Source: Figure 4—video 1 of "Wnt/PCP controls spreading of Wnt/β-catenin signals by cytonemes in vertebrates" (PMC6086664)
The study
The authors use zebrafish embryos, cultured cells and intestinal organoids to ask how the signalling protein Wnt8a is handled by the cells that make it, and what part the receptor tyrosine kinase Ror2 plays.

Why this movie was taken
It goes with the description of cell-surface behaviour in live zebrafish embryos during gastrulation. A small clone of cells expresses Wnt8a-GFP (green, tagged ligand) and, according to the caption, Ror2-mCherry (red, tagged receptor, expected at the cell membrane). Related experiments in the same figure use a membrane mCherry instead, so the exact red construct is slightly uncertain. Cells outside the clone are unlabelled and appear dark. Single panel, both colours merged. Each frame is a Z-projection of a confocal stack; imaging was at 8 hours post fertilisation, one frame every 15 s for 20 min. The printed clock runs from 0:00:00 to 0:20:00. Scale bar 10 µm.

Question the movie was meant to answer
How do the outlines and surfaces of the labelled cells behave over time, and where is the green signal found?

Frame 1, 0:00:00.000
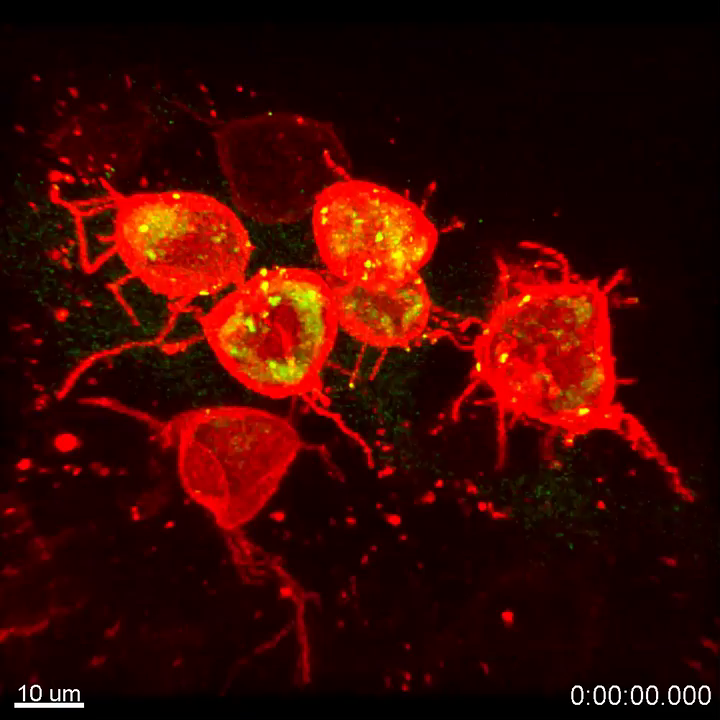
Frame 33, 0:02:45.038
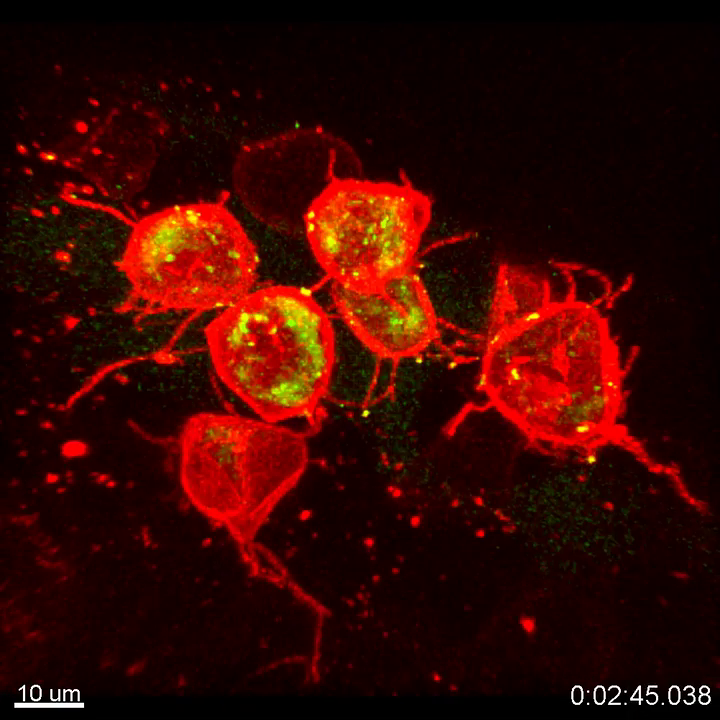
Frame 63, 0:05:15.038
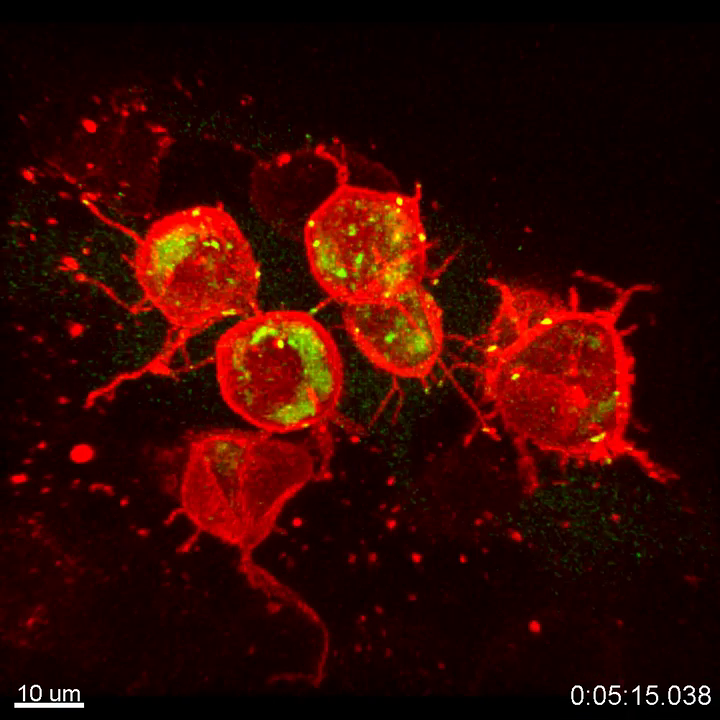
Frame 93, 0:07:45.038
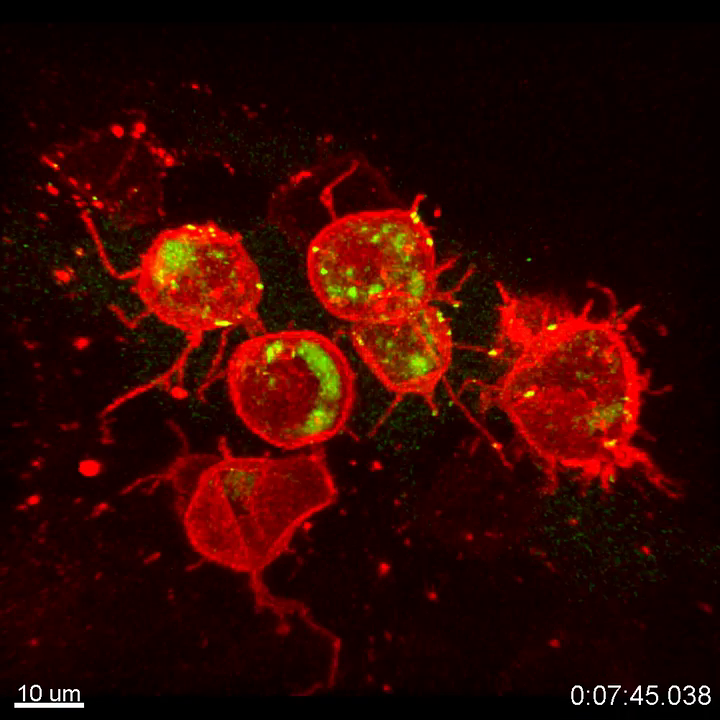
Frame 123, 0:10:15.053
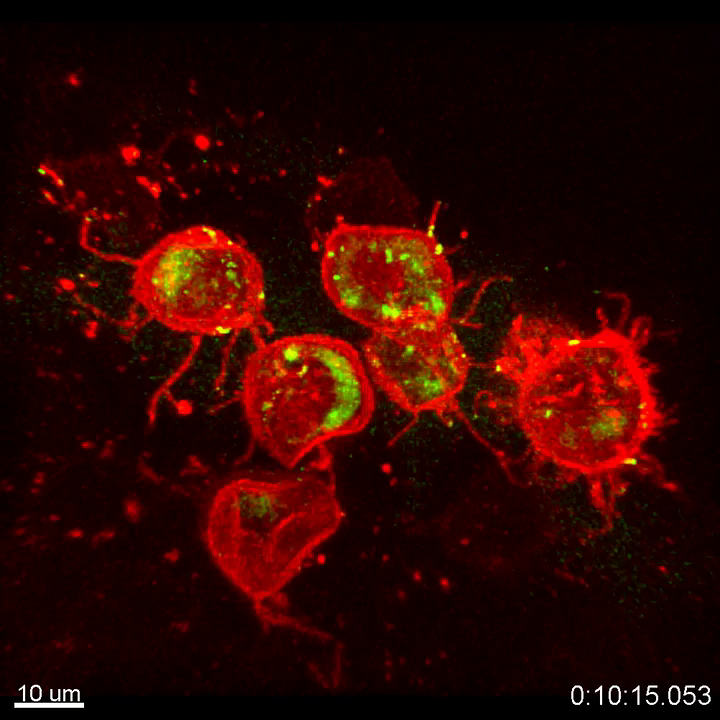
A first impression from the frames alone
A membrane-marked bead sits on a process, comes to lie beside it, and is met again by a process tip: possible migrasome. Frames: early on, a bead roughly 2 µm wide sits along or at a branch of the left cell's long lower process. From about 8:30 a bead of similar size lies just off the process and drifts slowly, and by about 18:45 a process tip ends on it. It carries no obvious Wnt8a. Knowledge: zebrafish gastrula cells leave migrasomes, membrane bodies that form on retraction fibres. Inference: this may be such a body, left by the process and later touched again, and the many other loose spots could have the same origin. Its identity across the movie is likely but not proven.

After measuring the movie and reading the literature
Bead leaves a filopodium, apparently touched again
In one living zebrafish embryo, one red-marked bead about 2 µm wide stays on or against a branch of a cell's long process for about 15 minutes, comes off for about three minutes, and then appears to be met again by the tip of the same process; whether the cell shed the bead or had only caught it is not known.

Three tests that the migrasome reading needs are missing: depth data to prove contact, a tetraspanin marker or electron microscopy to identify the body, and a view of its birth. What follows concerns one bead on one process of one cell.

Zebrafish gastrula cells in this clone extend long, branching processes into a space scattered with red bodies. The bead on the left cell's lower process is a single object in 81 of 81 distinct images, never moving more than 1.3 µm per step. At first it lies at a three-way junction, with threads towards the left cell, out into the gap and towards the centre cell; the last parts by about 7 min. The first reader thought it lay off the process from 8:30. In fact it hangs on a side branch or sits on the shaft until 14:45. A connectivity measure is high in 60 of 60 images up to then, near background in 10 of 10 from 15:00 to 17:15, and raised in 7 of 8 from 18:15, when the process tip meets the bead.

Some results count against a simple story. In frames 109 and 151 the bead looks separate although the measure is high. A control bead reads 75 at frame 1 without obvious contact, inside the range of the late re-contact. Motion relative to free beads does not differ between attached and free phases. Release is therefore well supported, and re-contact is apparent only.

The bead's place at a branch, its tether and its size of about 1.9 µm (an upper estimate) fit the description of migrasomes, which zebrafish gastrula cells are reported to make. But it is full-sized at frame 1, and its carrier is a lively filopodium, whose swellings can look the same. The strongest counter-evidence is a second bead, free in most early images, which another process of the same cell touches for about two minutes and lets go. Of four bodies tracked, two were touched and none was seen being born. At least 27 sizeable free bodies exist at frame 1, so the idea that loose spots in general arise by shedding is unsupported.

Wnt8a-GFP flickers near the bead early and is absent or weak later, unlike the paper's tip clusters, which start with Wnt8a, although one of those also turned red-only after parting. The paper reports filopodia counts and tip pruning, not this bead. The nearest paper opened describes Ror2-bearing tip vesicles handed to receiving cells. What remains new is one apparent return of a process to a released bead, of unknown cause.

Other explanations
(1) Debris or another cell's fragment caught by a filopodium, about 37%. For: 27 free bodies of at least 80 px at frame 1; another bead, free in most early images, was touched for about 2 min, let go, and perhaps touched again at frame 121, so re-contact needs no shedding. Against: tether and attachment over the first 15 min.
(2) Cytoneme delivery to an unlabelled cell, the paper's model, about 13%. For: averaged green leaves a dark area beside the late bead, and in Figure 5 video 1 a parted cluster turns red-only. Against: larger bead, mid-branch, little green from the start, no uptake seen.
(3) Projection overlap, about 3% for the first 15 min, but perhaps 25% for the late re-contact (under 2 min, no depth).
(4) Different early and late beads: rejected by the track, 81 of 81 images.
(5) Origin from the centre cell: open, as a thread to it is attached early.

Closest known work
Nearest opened: PMC10764289 (passages), zebrafish Wnt5b-Ror2 cytonemes; a tip vesicle carrying Ror2 and a membrane marker passes to a receiving cell and the protrusion retracts within 4 min. Same tissue and receptor; here no obvious ligand, no visible handover. PMC10698254 (passages) and PMC9023195 (passages), reviews of zebrafish gastrula migrasomes (Jiang et al. 2019, itself not opened): same stage and size class, but with markers and genetics. Left as new: only the apparent return of the same process to a released bead, n = 1, not described in the passages read.
Others: PMC11081009 (opened), filopodia can carry vesicles hard to tell from migrasomes. PMC11257967 (passages), filopodia-derived vesicles; vesicle formation by zebrafish Wnt8a filopodia listed as unknown. PMC3888416 (passages), Wnt8a puncta released from a zebrafish filopodium, mostly without membrane label. PMC12491826 (abstract only), airineme vesicles pulled by macrophages.

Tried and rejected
Motion coupling: residual movement against nearby free beads was similar attached (0.57-0.82 µm rms per step) and free (0.65), so it does not support attachment. Growth: red is clipped, and the area fall from about 6 to 2.6 µm2 partly reflects loss of adjoining process. Automatic cell tracking failed and was replaced by hand-set interpolated centres. Birth of other beads: every third image of the bottom cell's tail and the right cell's lower processes showed no clear pinching-off, a weak negative. Green haze as a negative stain: suggestive only, because it fades. Two searches on early-embryo debris clearance found no directly comparable paper. Not run: chance overlap rate of tips with free bodies.

